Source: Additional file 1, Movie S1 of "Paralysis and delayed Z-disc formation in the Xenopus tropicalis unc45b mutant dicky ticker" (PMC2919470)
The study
The authors characterise dit, a Xenopus tropicalis mutation found in a forward genetic screen for developmental mutations. They compare homozygous mutant embryos with wild type, map the mutation, and examine how muscle and its sarcomeres form, using live observation, antibody staining and confocal microscopy.

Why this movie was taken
It is part of the basic description of the live mutant. Two stage 40 tadpoles are filmed together in one field: wild type at the top, dit mutant at the bottom. It is a colour light-microscope movie of whole animals with no fluorescent marker described; colours are those of the animals and the background. The heart is the organ of interest, but no label in the frames marks its position. There is no printed clock or scale bar, and frame interval, playback speed and magnification are not stated.

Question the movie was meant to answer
What movement, if any, is visible in the heart of each tadpole, and do the two animals differ?

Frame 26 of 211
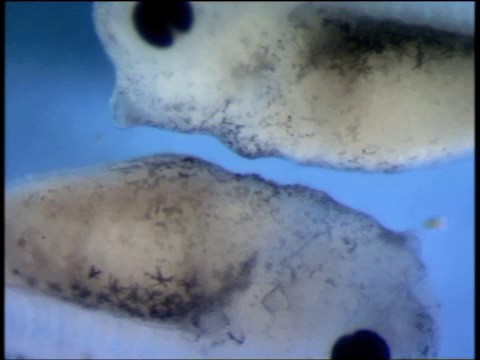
Two stage 40 *Xenopus tropicalis* tadpoles lie belly to belly, so the heart regions of both face the gap between them. In each, the heart should sit just under the ventral skin, behind the jaw and gill region and ahead of the yolk-rich gut. In the wild type this is probably the pigment-speckled bulge on the underside between mouth and belly; in the mutant, the matching pigmented ventral margin.

In normal tadpoles of this stage, pacemaker cells start an electrical wave that sweeps from atrium to ventricle. Calcium then lets myosin pull on actin in cardiomyocyte sarcomeres, and blood is driven into the gill arches and body. The movie asks whether dit hearts produce that movement. A still heart could reflect failed excitation, failed calcium release or defective sarcomeres, and live motion alone would not separate these.

Both animals have formed pigmented eyes, branched melanophores and a yolky trunk, so the mutant has not failed in general development. Its head and throat look greyer and more translucent, with a less sharply modelled underside; fluid accumulation from poor circulation is one possible cause, though lighting and tilt could contribute. One frame cannot show beating, so contraction in either heart remains undetermined.

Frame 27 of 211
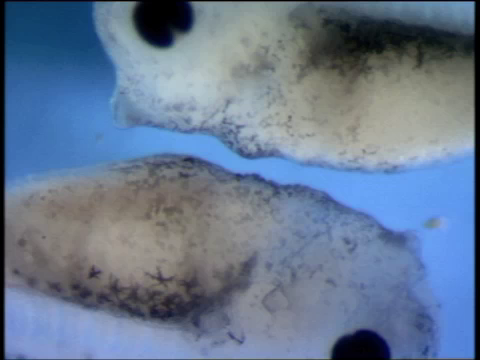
Neither heart shows a resolvable movement over this single-frame step. In the wild type, the melanophore-speckled skin over the presumed heart bulge keeps its outline and pigment pattern, and the mutant's ventral margin and translucent throat are equally unchanged. Neither animal twitched or drifted, so body movement should not hide a heartbeat here if one appears.

This stillness does not yet distinguish the two animals. Tadpole hearts of about this age typically beat on the order of a couple of times per second. If the frames were taken near video rate, which is not stated, one step would cover only a small part of a cycle, and could fall in diastole, when cardiomyocytes are relaxed and the ventricle wall moves slowly. The wild-type heart, expected to be beating, looks as still as the mutant's, so this pair of frames cannot be evidence of a contraction defect in dit.

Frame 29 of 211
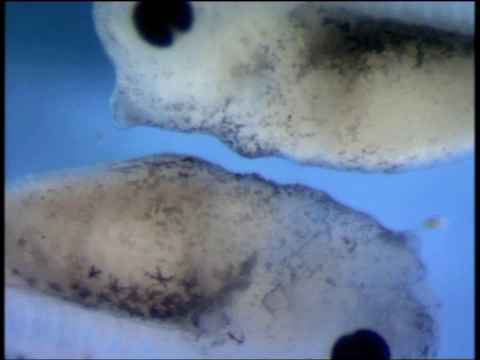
Neither heart produces a contraction that can be resolved over these two further steps. In the wild type, the skin over the presumed heart bulge keeps its contour, and the melanophores there hold their spacing. The faint differences in their sharpness are no larger than frame-to-frame flicker, so they cannot be read as the ventricle pushing on the overlying skin. The mutant's ventral margin and translucent throat are also unchanged, and neither trunk flexes.

The wild-type heart is expected to be beating, so it is probably between strong wall movements, or its small displacement is being hidden by the pigmented skin and limited resolution. The mutant's stillness therefore remains uninformative about its cardiomyocytes. A useful contrast would be repeated, localised movement in the wild-type heart region while the mutant stayed still, and that has not appeared yet.

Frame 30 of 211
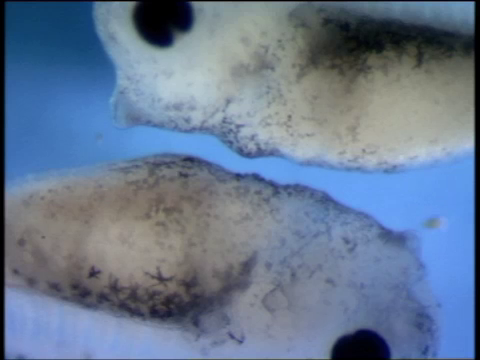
Neither heart makes a resolvable stroke over this single step. The mutant's throat is translucent enough that a strong contraction beneath it might tug on the overlying pigment cells or shift the tissue shading. Instead, its melanophores keep their spacing from the ventral margin to behind the eye, and a thin-walled, angular outline behind the eye, of uncertain identity, keeps its shape. The slight softening of detail there is no larger than frame-to-frame flicker, so it is not evidence of a weak beat or fluid movement.

The wild-type ventral bulge also holds its contour, so its presumably working heart gives no positive reference yet. Cardiomyocytes in either animal could be relaxed, moving too little to displace the skin, or, in dit, unable to shorten; this step does not favour any of these.

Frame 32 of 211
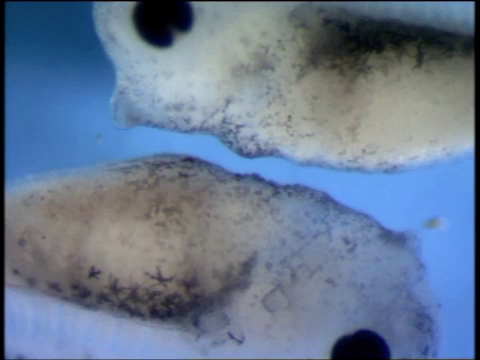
The wild-type heart may be starting a cycle, although these two steps alone do not resolve a stroke. Since frame 26 the tissue inside its pigmented ventral bulge has dimmed by about 1%, slightly more than flicker, and the tissue just dorsal to it, toward the gill region, has dimmed by a similar amount. The melanophores over the bulge keep their positions. A chamber thickening or filling beneath the skin would begin this way, but the change is still small enough to need the next frames to confirm it.

The mutant's ventral margin, throat pigment cells and angular outline behind the eye show no comparable dimming. That is not yet evidence of a silent heart. Six steps at video rate would last only a fifth to a quarter of a second, less than one beat at one or two beats per second, so a beating mutant heart could be between strokes. Both trunks are also still, so the mutant's lack of body movement says nothing about its skeletal muscle.

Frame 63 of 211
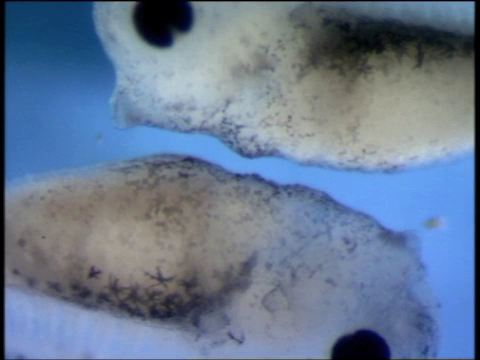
The wild-type heart beats in this interval. The tissue inside its pigmented ventral bulge darkens by about 4% and recovers twice, darkest near frames 36 and 56, each dark phase lasting about nine frames. The tissue just dorsal to it reaches its own darkest point about four frames earlier each time, then brightens as the ventral tissue darkens. Frame 63 falls on the pale plateau between beats.

In *X. tropicalis* at stage 40, the thin-walled atrium lies dorsally and the thicker ventricle ventrally (PMC2786259). The order therefore fits an excitation wave reaching the atrium first and the ventricle after an atrioventricular delay, though the chamber walls are not resolved. The shading does not say whether dark means a filled or a contracted chamber. The front of the bulge also shifts outward during the dark phase by a percent or two of the eye's width, so the stroke reaches the skin slightly.

The mutant's ventral margin and throat do not darken in step or show a rhythm of their own. Its heart has now been still through two wild-type beats, in the same field and light, which points to a real cardiac difference. Neither trunk flexes.

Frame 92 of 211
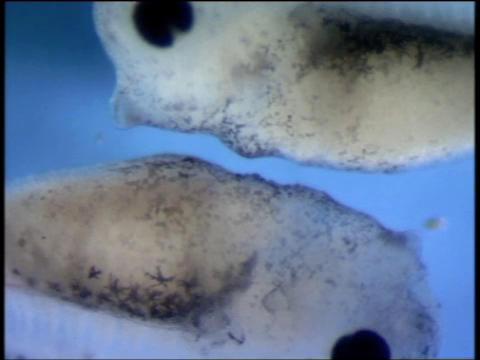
The wild-type heart completes another beat, and its next is just starting at frame 92. The ventral heart tissue darkens by about 4% near frame 77, some 20 frames after the previous dark phase, and then pales. The dorsal tissue again darkens first, near frame 73, and is brightest by about frame 80. A small jolt of the whole image between about frames 77 and 81 makes this beat less clean, but it affects both animals and lasts only a few frames, whereas the dark phase lasts about seven and is confined to the wild-type heart region.

The repeat at the same interval argues for a pacemaker-driven beat over random shading. The two chambers changing in turn also fits blood passing from one to the next, although no flowing cells can be seen.

The mutant's ventral margin and throat show only the shared jolt, with no local rhythm. Its translucent throat should make a beat easier to see, so the absence of one suggests that the cardiomyocytes do not shorten, or do so very weakly. The movie cannot say whether excitation, calcium release or sarcomeres are at fault. Neither throat has swollen or drained.

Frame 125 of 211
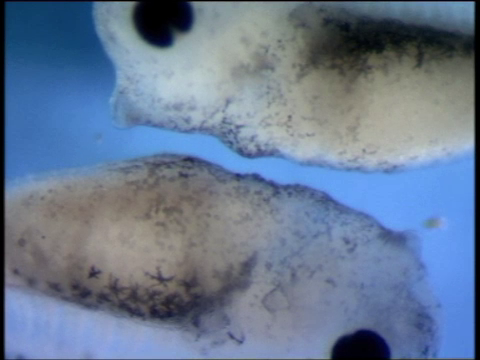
The wild-type heart beats twice more, with its ventral tissue darkest near frames 97 and 117 and pale again by frame 125. The intervals stay close to 20 frames, so the pacemaker is holding a steady rate. Each time the dorsal tissue darkens about four frames ahead, roughly a fifth of a cycle, which is what an atrioventricular delay would produce. The brighter look of frame 125 is partly this recovery between beats, and the throat farther forward shows no matching rhythm.

The stroke still nudges the body wall only slightly: the front and rear edges of the bulge move in opposite senses by about a percent of the eye's width. That is probably the heart rocking inside the pericardial space as it fills and contracts.

The mutant shows no such darkening at its ventral margin or in its greyish throat, and no edge movement. It also shows no trunk twitch or lasting change in throat swelling. A mutant heart that contracted with normal strength under similarly thin tissue should have been visible by now.

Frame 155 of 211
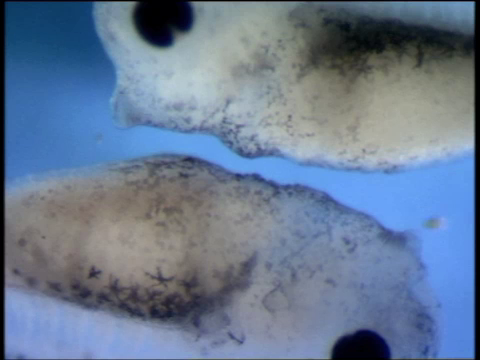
The wild-type heart beats once fully and is inside the next beat at frame 155. Its ventral tissue is darkest near frame 137, pales, and is darkening again from frame 154. The dorsal tissue leads again, darkest near frames 134 and 153, and brightens while the ventral tissue is dark. The skin pigment over the heart shifts by only a fraction of a percent of the eye's width, so the shading comes mainly from tissue beneath it. Changing muscle thickness and blood content in an atrium and a ventricle could both contribute, and the shading does not separate them.

The mutant's heart region shows no comparable change. That fits a heart that is not contracting, or is contracting much more weakly than the wild type. The cause, whether excitation, calcium release or sarcomeres, is not visible here.

Both trunks are still, and the mutant's greyish throat has neither swollen nor drained, so fluid build-up or heart enlargement is not progressing over this interval.

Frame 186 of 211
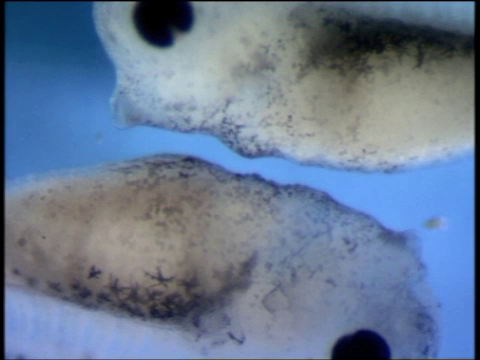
The wild-type heart finishes the beat in progress, darkest near frame 158, and completes another near frame 178. Frame 186 lies on the pale plateau between beats. The ventral tissue dims by the same 4% or so on each beat, and the dorsal tissue leads by about three to five frames as before. The steady depth and spacing show no dropped or extra beats. The front of the bulge moves outward slightly in each dark phase.

The mutant heart region makes no stroke, and its melanophores and ventral margin do not move with any rhythm. The comparison therefore supports a silent or nearly silent dit heart.

The mutant's throat remains greyish and translucent without further distension. If its heart is not pumping, any retained fluid is probably near balance over this short interval. Its intact form does not argue against heart failure: lower vertebrate embryos can survive for days on passively diffused oxygen when the heart fails, and *X. tropicalis* *muzak* mutants with no heartbeat reach feeding tadpole stages (PMC2786259).

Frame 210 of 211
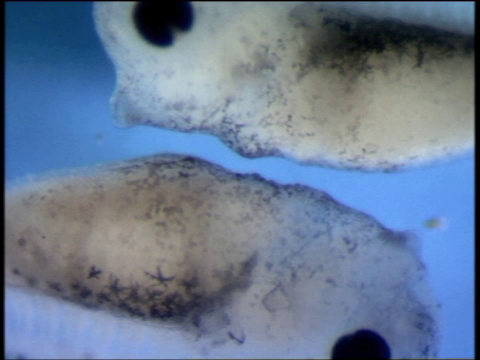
The wild-type heart beats once more, darkest ventrally near frame 198, with the dorsal tissue leading from about frame 195. At frame 210 it is pale again, between beats. The changing tissue fills the bulge between jaw and gut and reaches up toward the gill region, where a ventral ventricle and a more dorsal atrium should lie. Individual chamber walls are not resolved, so stroke volume cannot be judged.

The mutant's ventral margin, throat pigment and angular outline behind the eye stay put, and its throat neither swells nor drains. No local shading rhythm appears while the wild-type heart works in the same light.

The hearts therefore differ: one beats regularly and the other shows no beat. Sarcomere failure is the best explanation for dit, although it is not visible in this movie. The mutation hits the myosin co-chaperone gene *unc45b*, and its thick filaments fail to form (PMC4676352). In zebrafish, *unc45b* mutants also lack cardiac contraction and circulation (PMC3492250). Calcium imaging alongside sarcomere staining of the heart would test whether excitation and calcium release are still intact.

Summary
In a normal tadpole heart, pacemaker cells trigger a wave from atrium to ventricle. Calcium lets cardiomyocyte sarcomeres shorten, and blood leaves for the gill arches and body. The wild-type heart beats throughout this movie. Tissue inside its pigmented ventral bulge darkens by about 4% and recovers nine times, darkest near frames 36, 56, 77, 97, 117, 137, 158, 178 and 198, each dark phase lasting seven to nine frames. Tissue just dorsal to it darkens about three to five frames earlier, then brightens while the ventral tissue is dark. This fits an atrium leading a ventricle, since the atrium lies dorsally at this stage (PMC2786259). The rhythm also reaches the skin: the front of the bulge moves by about 1 to 2% of the eye's width, with the rear roughly opposite. The shading does not say whether the dark phase is filling or contraction. The mutant's ventral margin, throat and melanophores show no rhythm at this or any similar period, and its throat neither swells nor drains. Both trunks stay still from frame 26 to 210.

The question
Answered for movement. The wild-type heart beats regularly, about once every 20 frames, and no beat is visible in the mutant, so the two animals differ. A rhythm one-fifth as strong as the wild type's would have been picked up across the mutant's ventral heart and throat region; a fainter twitch, or one under more opaque tissue, could be missed. In the study's companion movie of both genotypes, the wild-type heart region pulses before the animals are touched and the mutant's does not. The movie cannot separate failed excitation, calcium release or sarcomere function. Other work points to sarcomeres: dit disrupts the myosin co-chaperone *unc45b* and thick filaments fail to form (PMC4676352), and zebrafish *unc45b* mutants lack cardiac contraction (PMC3492250).

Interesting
1. The wild-type pacemaker is steady, with every interval 20 or 21 frames. At 25 to 30 frames per second, which is not stated, that would be 1.2 to 1.5 beats per second. Confidence in the rhythm is high; confidence that the dorsal and ventral zones are atrium and ventricle is moderate. Faster imaging at higher magnification would settle the chambers and the phase of contraction.

2. The mutant's head and throat look more translucent and its underside is less sharply modelled. This could mean mild oedema, which appears by stage 43 in the beatless *muzak* mutant (PMC2786259), or thinner head muscle. The angular outline behind the eye is probably not the otic vesicle, because it lies on the ventral side of the eye's level; a gill-region fold is one guess. Confidence in the causes is low, since lighting and tilt differ. Sections, muscle staining and a tracer for fluid clearance would separate them.

3. The mutant's belly is darker and warmer in tone toward its ventral side, and looks pinkish there in the companion movie. Red cells that never left the ventral blood islands, as in *muzak* (PMC2786259), are a possible cause. Confidence is low; staining for haemoglobin would test it. The pigment difference along the upper flank is weaker evidence, because in the companion movie, with both animals side-on, both carry a dense dark band over the gut.

